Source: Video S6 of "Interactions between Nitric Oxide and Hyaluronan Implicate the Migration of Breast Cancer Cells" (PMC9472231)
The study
The authors examine how nitric oxide and hyaluronan (HA), a polysaccharide of the extracellular matrix, react with each other, and test what they do to nitric oxide levels, attachment and migration in two triple-negative breast cancer cell lines, MDA-MB-231 and HCC1806.

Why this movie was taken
It is one of a set of gap (wound healing) assays on HCC1806 cells transfected with iNOS, an enzyme that makes nitric oxide, either untreated or given 100, 500 or 1000 µg/mL of 1000 kDa HA. This one is the 100 µg/mL condition. Cells were grown overnight in a two-well silicone insert; removing it left a cell-free gap. Medium was serum-free. Single panel, greyscale, no fluorescent marker, taken in an IncuCyte live-cell imager every 2 h; the printed clock runs from 0 to 22 h. Scale bar 800 µm; field 2.75 x 2.43 mm.

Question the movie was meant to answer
With this dose of HA, does the gap between the two cell sheets change over time, and if so how?

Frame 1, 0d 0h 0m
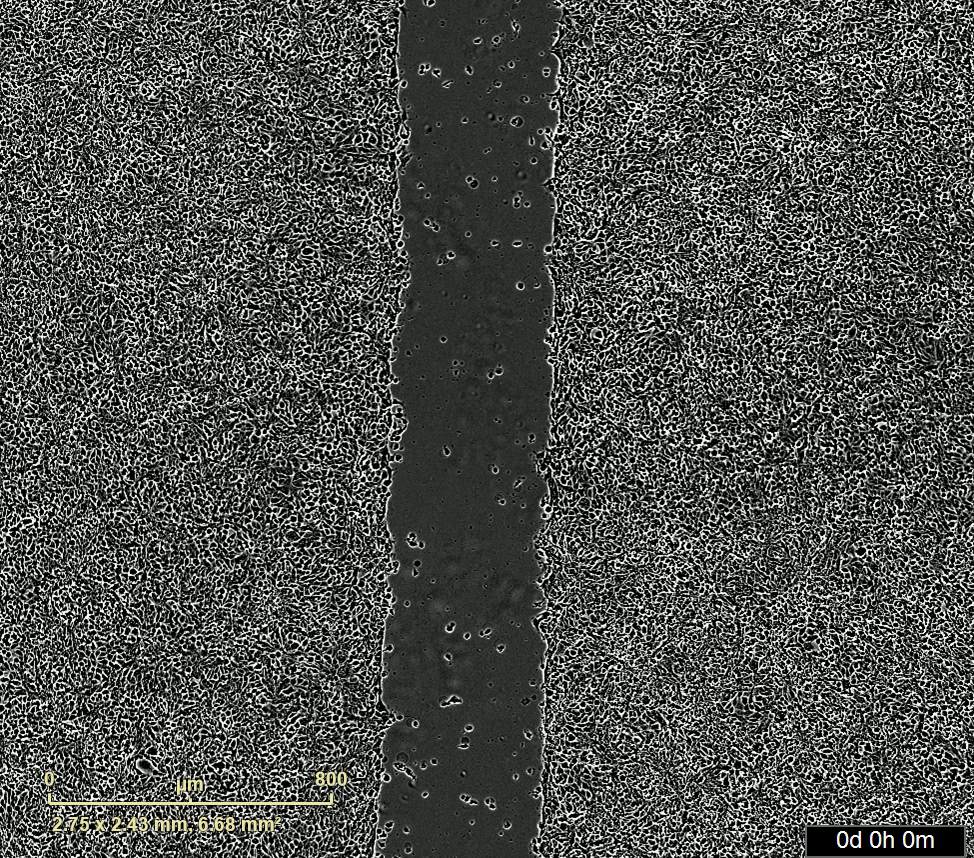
Two confluent sheets of HCC1806 breast cancer cells face each other across bare substrate. Cells at a new free edge normally lose contact inhibition on that side, extend actin-driven lamellipodia, grip the surface through integrins and pull on followers through cell-cell junctions, so the sheet advances. Division can add cells, though serum-free medium should limit its share. These cells carry iNOS, which makes nitric oxide from arginine; depending on its level, nitric oxide can promote or restrain migration in other tumour cells. The added 1000 kDa hyaluronan could act through receptors such as CD44, coat cells and substrate, or react with nitric oxide and lower the amount reaching the cells. The assay reads only the net effect on closure, so it cannot separate these routes without the other doses.

The system is at its starting point: the sheets are tightly packed up to nearly straight margins about 430–450 µm apart, shaped by the insert's wall rather than by migration. The border cells show no broad lamellipodia or leader-cell fingers at this resolution, only slight scalloping. The small round bodies scattered in the gap are probably loose or poorly attached cells and debris; any that are alive could later spread and contribute to filling it.

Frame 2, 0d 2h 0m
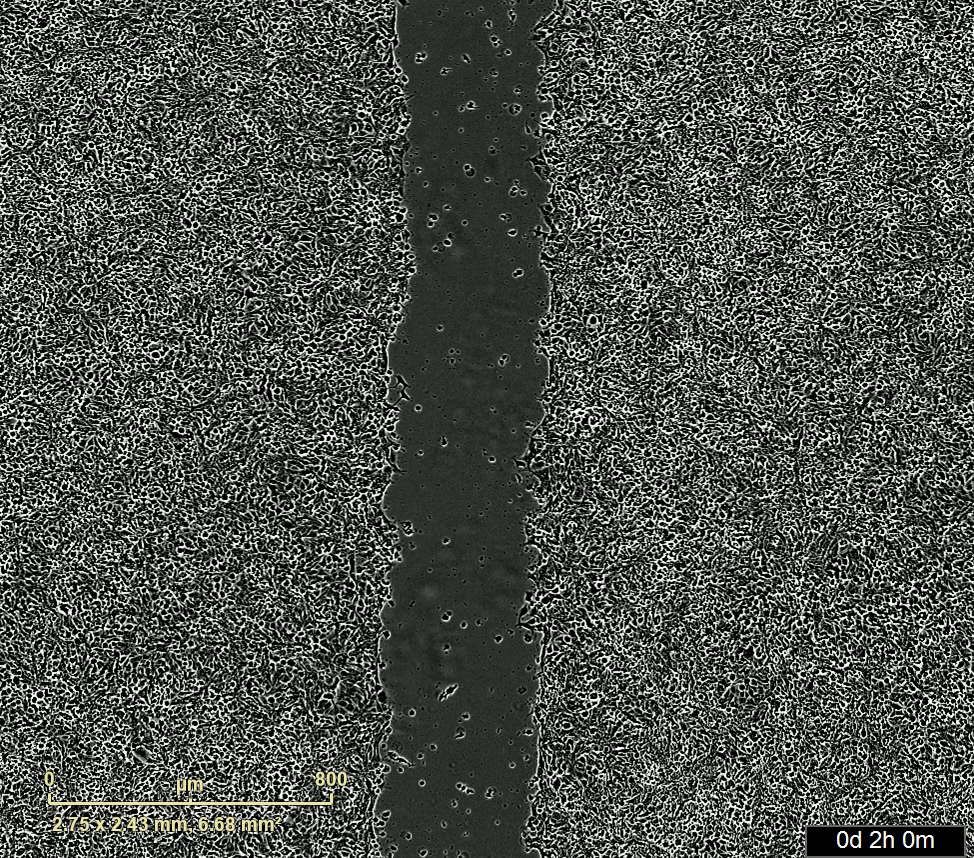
The border cells have begun to move into the free space, and both sheets contribute. The gap has narrowed from about 430–450 µm to roughly 390–420 µm along most of its length, so each front has probably gained only 10–20 µm, about a cell diameter or less. The advance is uneven: the margins are now more ragged, with small lobes and a few angular, splayed cells jutting out, while neighbouring stretches have hardly moved. This fits edge cells polarizing and extending protrusions locally, some ahead of others, before any coordinated sheet movement; lamellipodia themselves are not resolved.

Just behind both fronts the cells look less tightly packed, probably because they are spreading as the border moves forward. The deeper sheet remains confluent. Most loose bodies in the gap stay rounded and keep their relative positions, so they have not yet helped fill it. Early migration therefore proceeds with hyaluronan present, but whether it is slowed or helped needs the untreated movie.

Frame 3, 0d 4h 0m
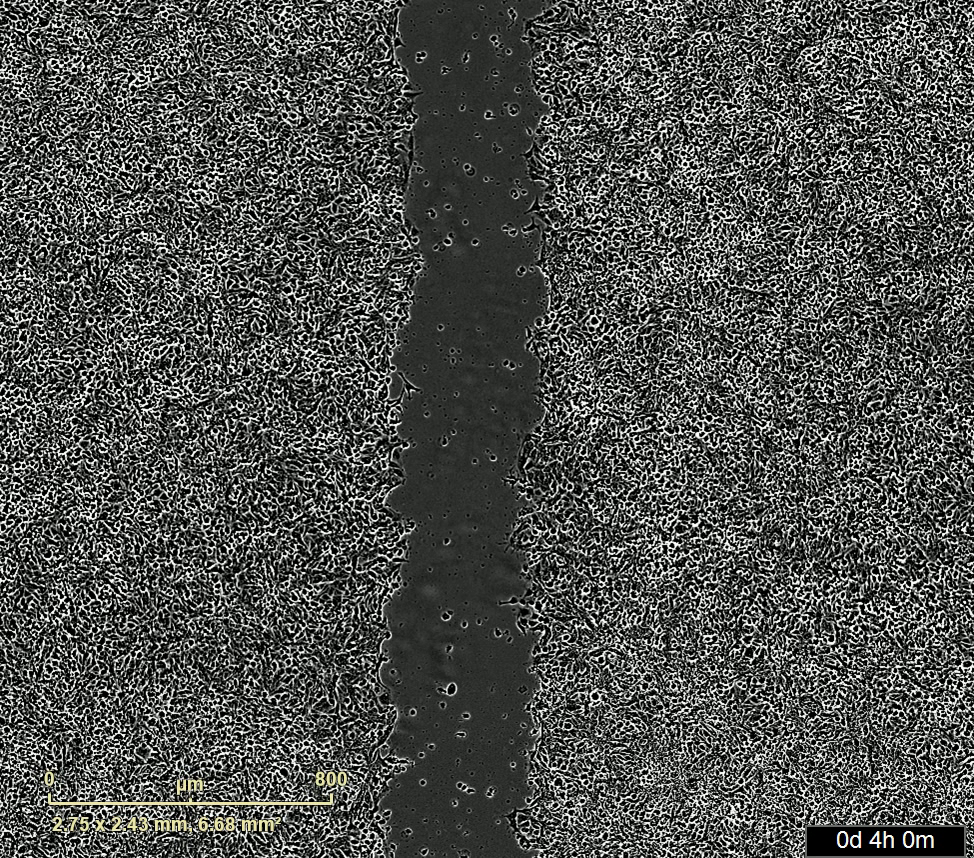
Both sheets keep advancing at about the pace of the first interval. The gap is now roughly 340–390 µm wide, so each front has gained about another 10–20 µm, or 5–10 µm per hour. The fronts are moving as cohesive sheets: nearly all the border cells stay joined to neighbours. The advance remains patchy, with a small cluster of angular, splayed cells below mid-height on one margin now reaching further into the gap, while nearby stretches lag. Some cells behind this cluster lie as oblique streaks, which would fit followers aligning under tension from leaders, though one frame cannot show that.

Behind the margins the sheets remain confluent, so spreading and crawling from a packed reserve probably account for most of the gain. One elongated cell isolated in the gap has rounded up, either entering mitosis or losing its grip. Most other loose bodies are still unspread, so closure is coming from the sheets.

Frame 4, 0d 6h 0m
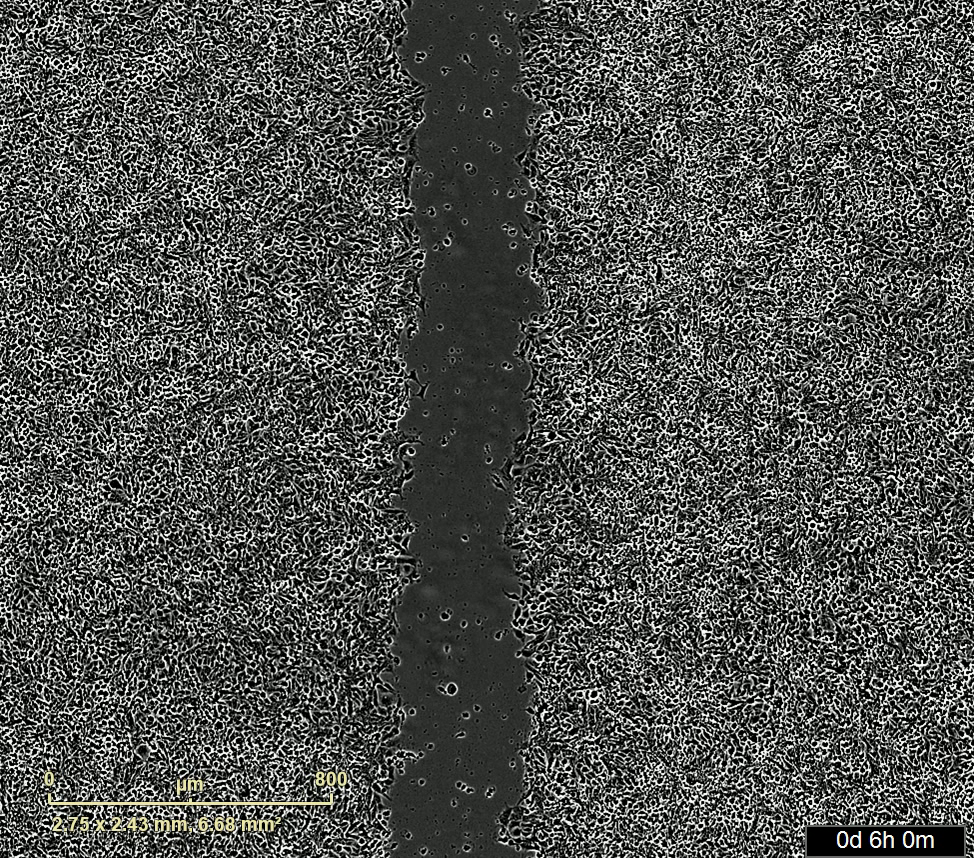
Both sheets keep closing the gap as cohesive fronts, slightly faster than before. The gap is now roughly 275–360 µm wide, so each margin has gained about 20 µm on average, and there is no sign yet that the cells have stalled or run out of reserve.

The edge is evening out locally. The splayed cluster that jutted out at 4 h still has a cell pointing into the gap, but its tip has drawn back by about 15 µm while the neighbours have come up behind it, so its lead has shrunk. A deep bay near mid-height on the opposite margin has largely filled. Retraction of weakly anchored protrusions, with neighbours pulling laggards along through junctions, would probably produce this; actin and adhesions are not visible. A few elongated cells now sit just ahead of one front near mid-height, barely joined to it.

Border cells stay loosely packed and the deeper sheets confluent, still fitting spreading and crawling. The largest rounded body in the gap remains single, giving no evidence of division there.

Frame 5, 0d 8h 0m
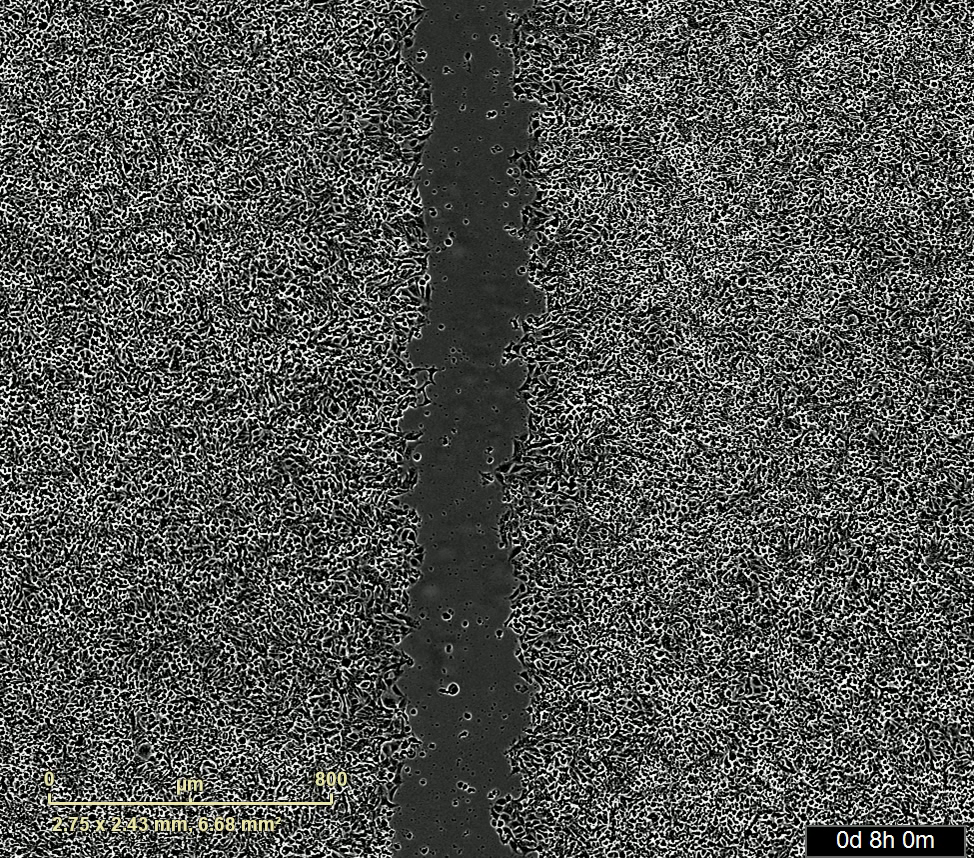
Both sheets keep migrating without stalling, and the gap is now roughly 230–345 µm wide, about a third narrower than at the start. The fronts no longer share the work equally everywhere: in the upper half one margin has moved about 20 µm, while parts of the opposite margin barely moved and still hold bays.

Near mid-height the sheet has come up behind the few elongated cells that sat ahead of one front. One of these forerunners, now splayed, touches the sheet only at its rear and still leads there, cutting the gap to about 190 µm, so contact has been made but it has not visibly been taken into the sheet. The splayed cluster that led lower on the same margin is now flush with its neighbours, which fits followers catching up with a leader that stops advancing.

On the faster margin, many cells in the first few rows look larger, more elongated and pointed toward the gap. This fits spreading and traction passing from the border into follower rows, probably through junctions, while the deeper sheet stays confluent. The largest rounded body in the gap is still single and unspread.

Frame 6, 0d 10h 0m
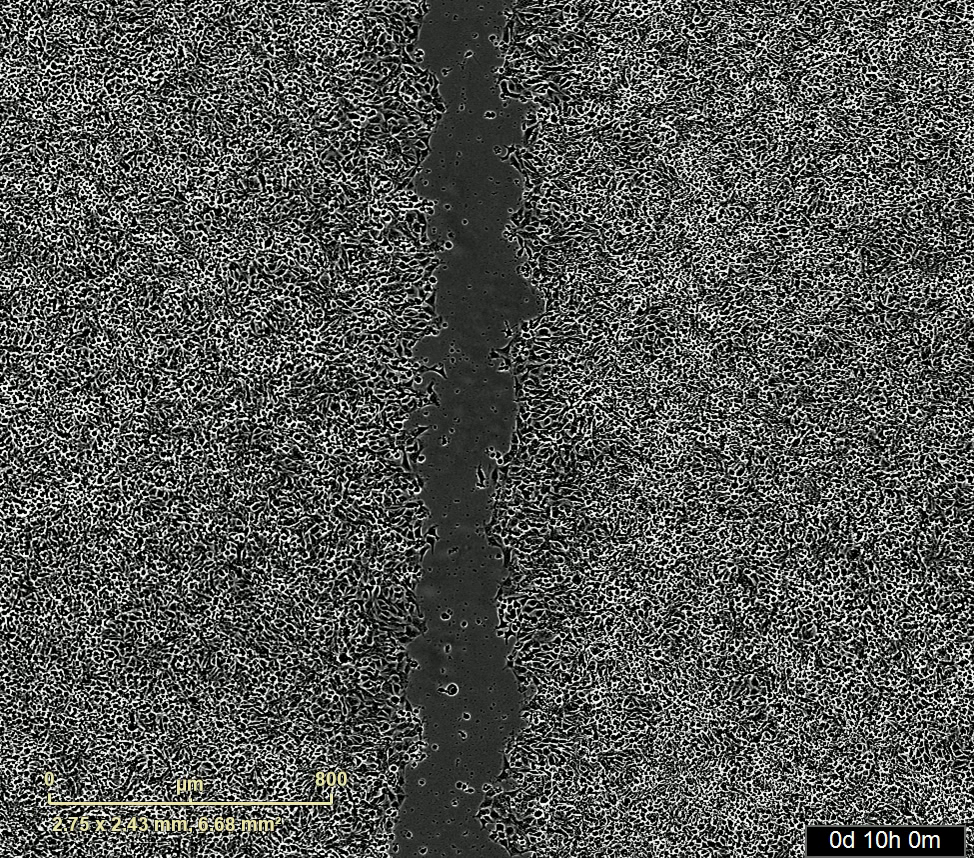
Both sheets are still migrating as connected fronts, and the gap is now roughly 160–320 µm wide, having lost about 30–60 µm along many stretches. Progress remains patchy: the narrowest strait, in the lower half, formed as cells on both sides advanced, while the deep bay in the upper-middle of one margin has barely filled.

The response now reaches further back. In both sheets, many cells up to about 150–200 µm behind the border look larger, more loosely packed and elongated toward the gap, whereas cells deeper in keep their packing. This fits followers being pulled through junctions and crawling themselves as crowding eases, so the advance probably draws on a wider cell reserve; division cannot be excluded.

A few splayed border cells with pointed processes reach from opposite margins near mid-height, but none bridge the gap. The forerunner that touched one front at 8 h is now an elongated cell standing clear ahead of it, so it moves partly on its own rather than being held by the sheet. The largest rounded body remains unspread.

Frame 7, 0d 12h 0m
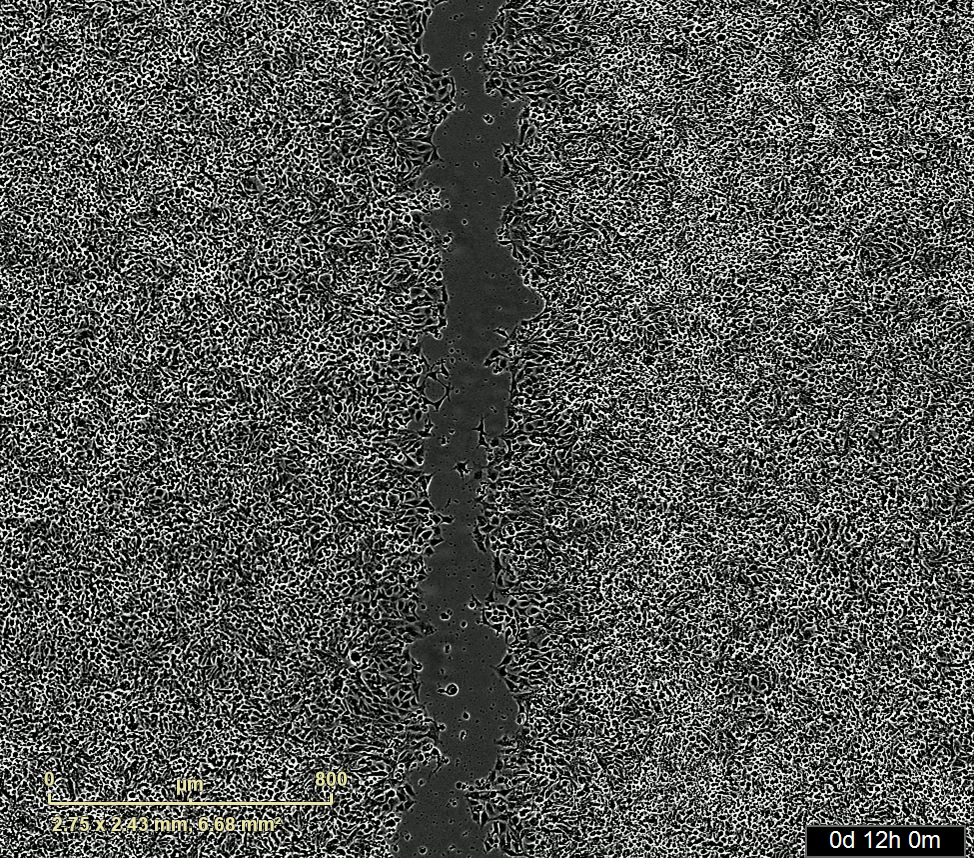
Both sheets are still closing the gap collectively, with no sign of stalling; the average width fell by about 45 µm in this interval. The gap is now roughly 75–280 µm wide, and the narrowest straits lie near the top and just below mid-height, where opposite cells are still some 75–85 µm, a few cell diameters, apart. Elsewhere the deep bay in the upper-middle of one margin has hardly filled while the cells facing it gained about 30 µm, so migration remains locally controlled.

Border cells also now join sideways. Near mid-height, thin splayed cells that reached out separately at 10 h appear to surround a small patch of bare substrate. Pockets like this could fill by crawling or by cells pulling together along their rim; neither is resolved here.

A star-shaped, spread cell stands alone in the strait just below. It is probably one of the forerunners that has moved further ahead, though a 2 h step leaves its identity uncertain. Followers remain elongated toward the gap, consistent with continued traction through the sheet, while the largest rounded body stays unspread.

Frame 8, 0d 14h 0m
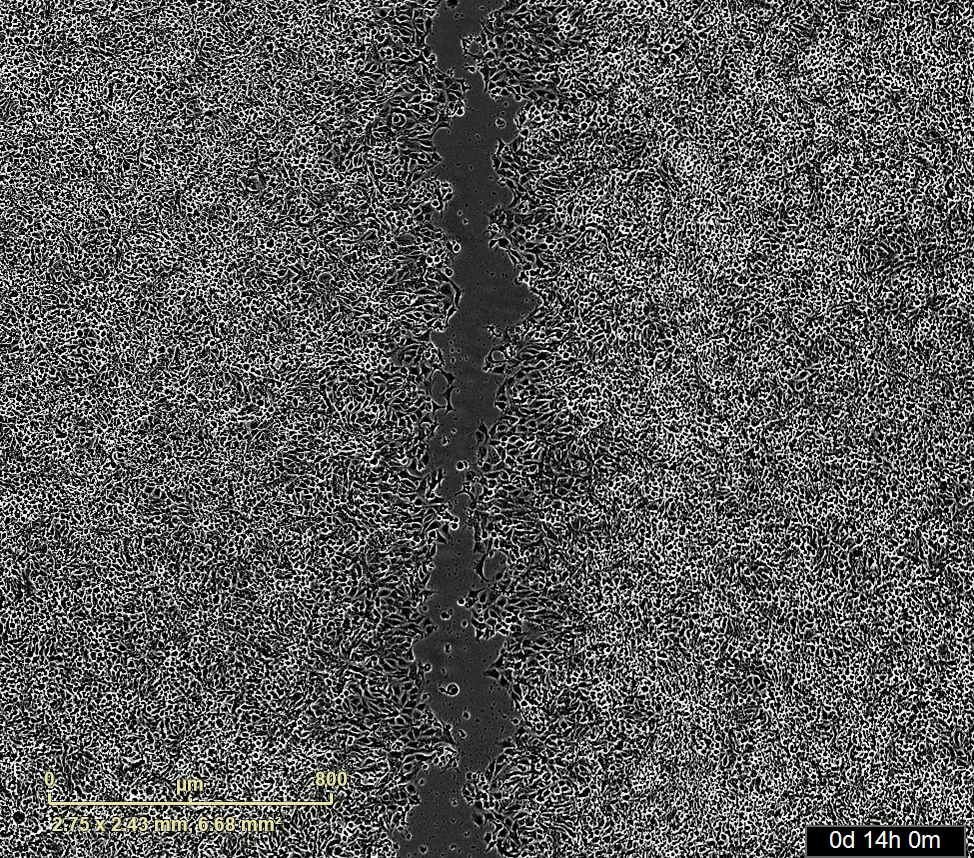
Both sheets keep closing the gap as cohesive fronts, at the fastest pace so far: its average width fell by about 50 µm in 2 h, or roughly 12 µm per hour for each front. Opposite cells have nearly met in three straits, near the top, just below mid-height and near the bottom, where only about 20–40 µm of bare surface separates them. I see no definite bridge. The widest stretches still span about 255 µm. The deep bay has shallowed by only about 15 µm, while the cells opposite it have advanced about 30 µm.

The star-shaped cell has probably rounded up, since a compact, bright-rimmed cell with a smaller rounded body against it now sits in its place. It could be entering mitosis or losing adhesion. A pair of rounded cells side by side near one border is a weak hint of division.

The bare patch enclosed near mid-height persists, and arched border cells now partly surround others on the opposite margin. Cells seem to join around bare substrate faster than they cover it, which argues against rapid purse-string closure there. Followers remain elongated toward the gap, probably still crawling and under traction.

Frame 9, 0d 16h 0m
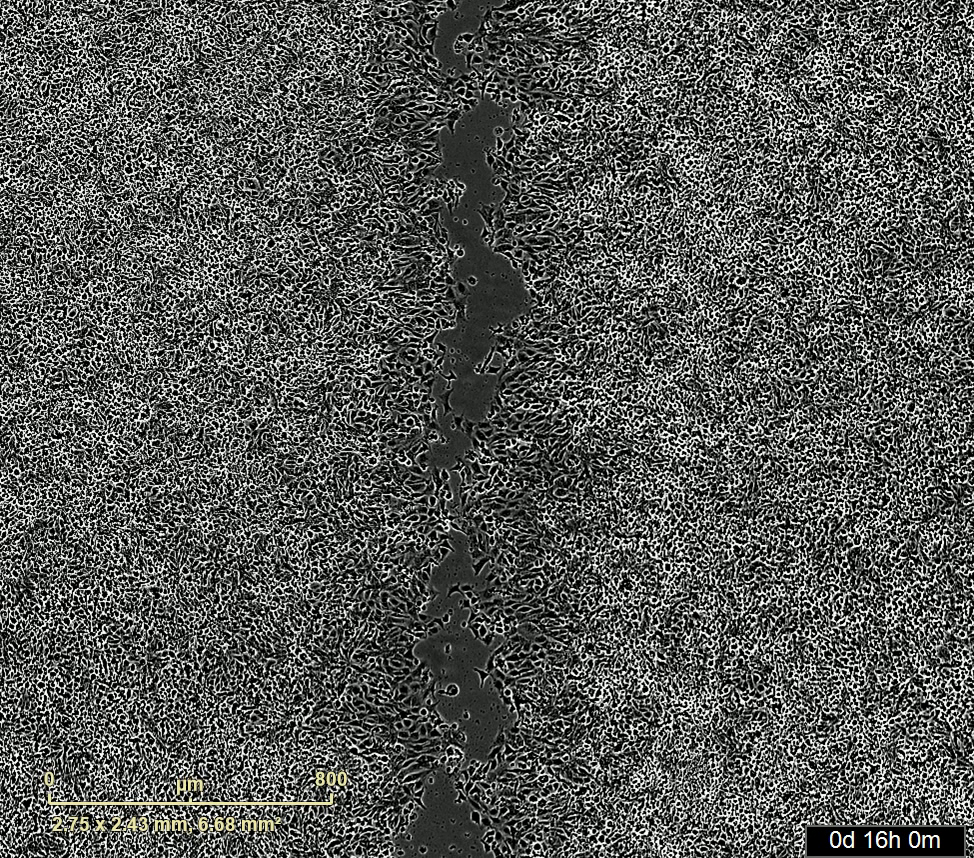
The two sheets have now met and joined in three places: near the top, just below mid-height and near the bottom, the three straits that were narrowest at 14 h. The continuous gap has become a chain of bare islands, still up to about 200–240 µm across. Cells line both sides of these contacts with no visible recoil or piling up, which fits contact inhibition of locomotion and new cell-cell junctions, though neither is resolved.

Closure below mid-height looks like zippering: the strait has filled from both sides, leaving only a thin bare slit. A splayed cell now sits where the rounded cell was, just above this slit, so that cell has probably gripped and spread again; an oval cell nearby leaves division possible.

The patches framed by arched border cells have had different fates. One near the top has mostly filled, those near mid-height and below it have opened back into the gap as their rims parted, and one on the opposite margin persists beside a stretched cell. Such rims therefore do not reliably tighten around bare substrate.

The deep upper bay still fills slowly, so meeting elsewhere has not sped it up. A triangular, splayed cell juts into the lower island as a possible new leader, while the largest rounded body remains unspread.

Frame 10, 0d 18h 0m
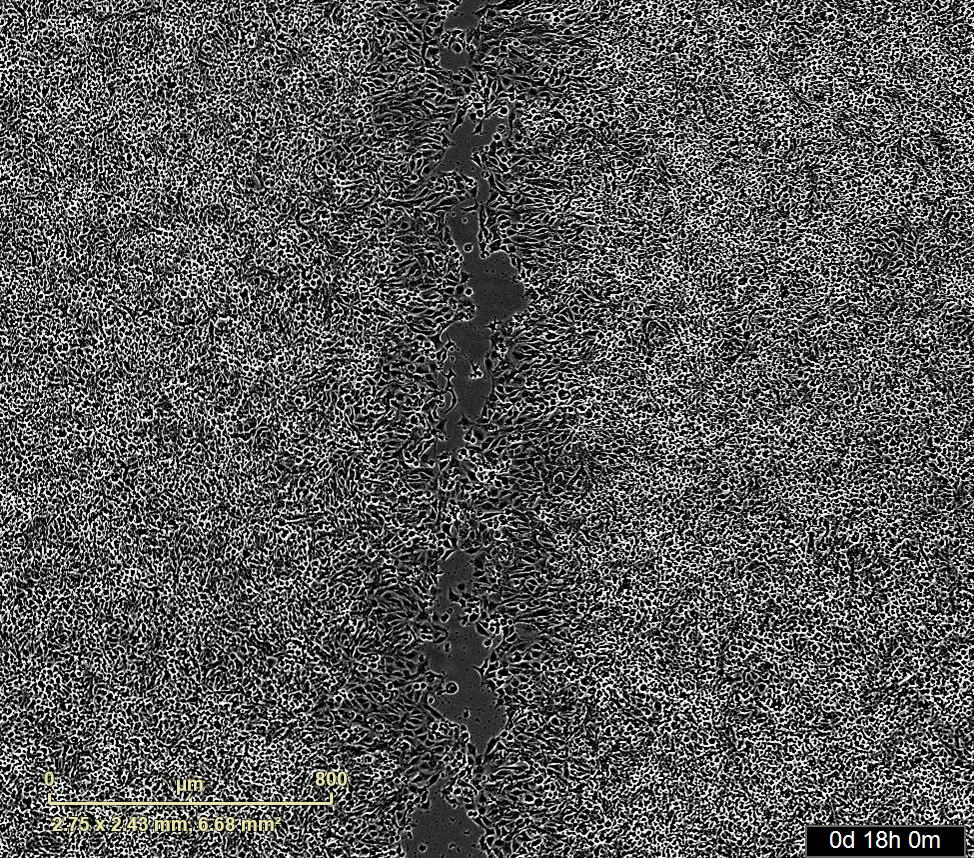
The joined regions are widening while both sheets crawl into the bare islands between them. The contact near the top has grown to about 120 µm long, and the slit below mid-height has filled, leaving a continuous cellular bridge about 250 µm long. In the upper island, rows of elongated cells from one margin have reached across to, or almost to, the opposite front, pinching off a small pocket. Closure therefore spreads along existing contacts and also starts at new ones.

The deep upper bay keeps narrowing slowly: its own margin has advanced about 10 µm, much as in earlier intervals, and the cells opposite about 20 µm, leaving about 145 µm at its widest. Its outline is broad and irregular, so crawling explains it better than a purse-string.

Near mid-height, the stretched cell that framed a bare patch on one margin has lost that form, and a clump of small rounded bodies with one splayed tip lies in its place. This could be lost adhesion, division or death. On the opposite margin, arched cells still frame small bare patches. The triangular cell in the lower island still points into the gap, but its tip has not advanced and its neighbours have closed up behind it.

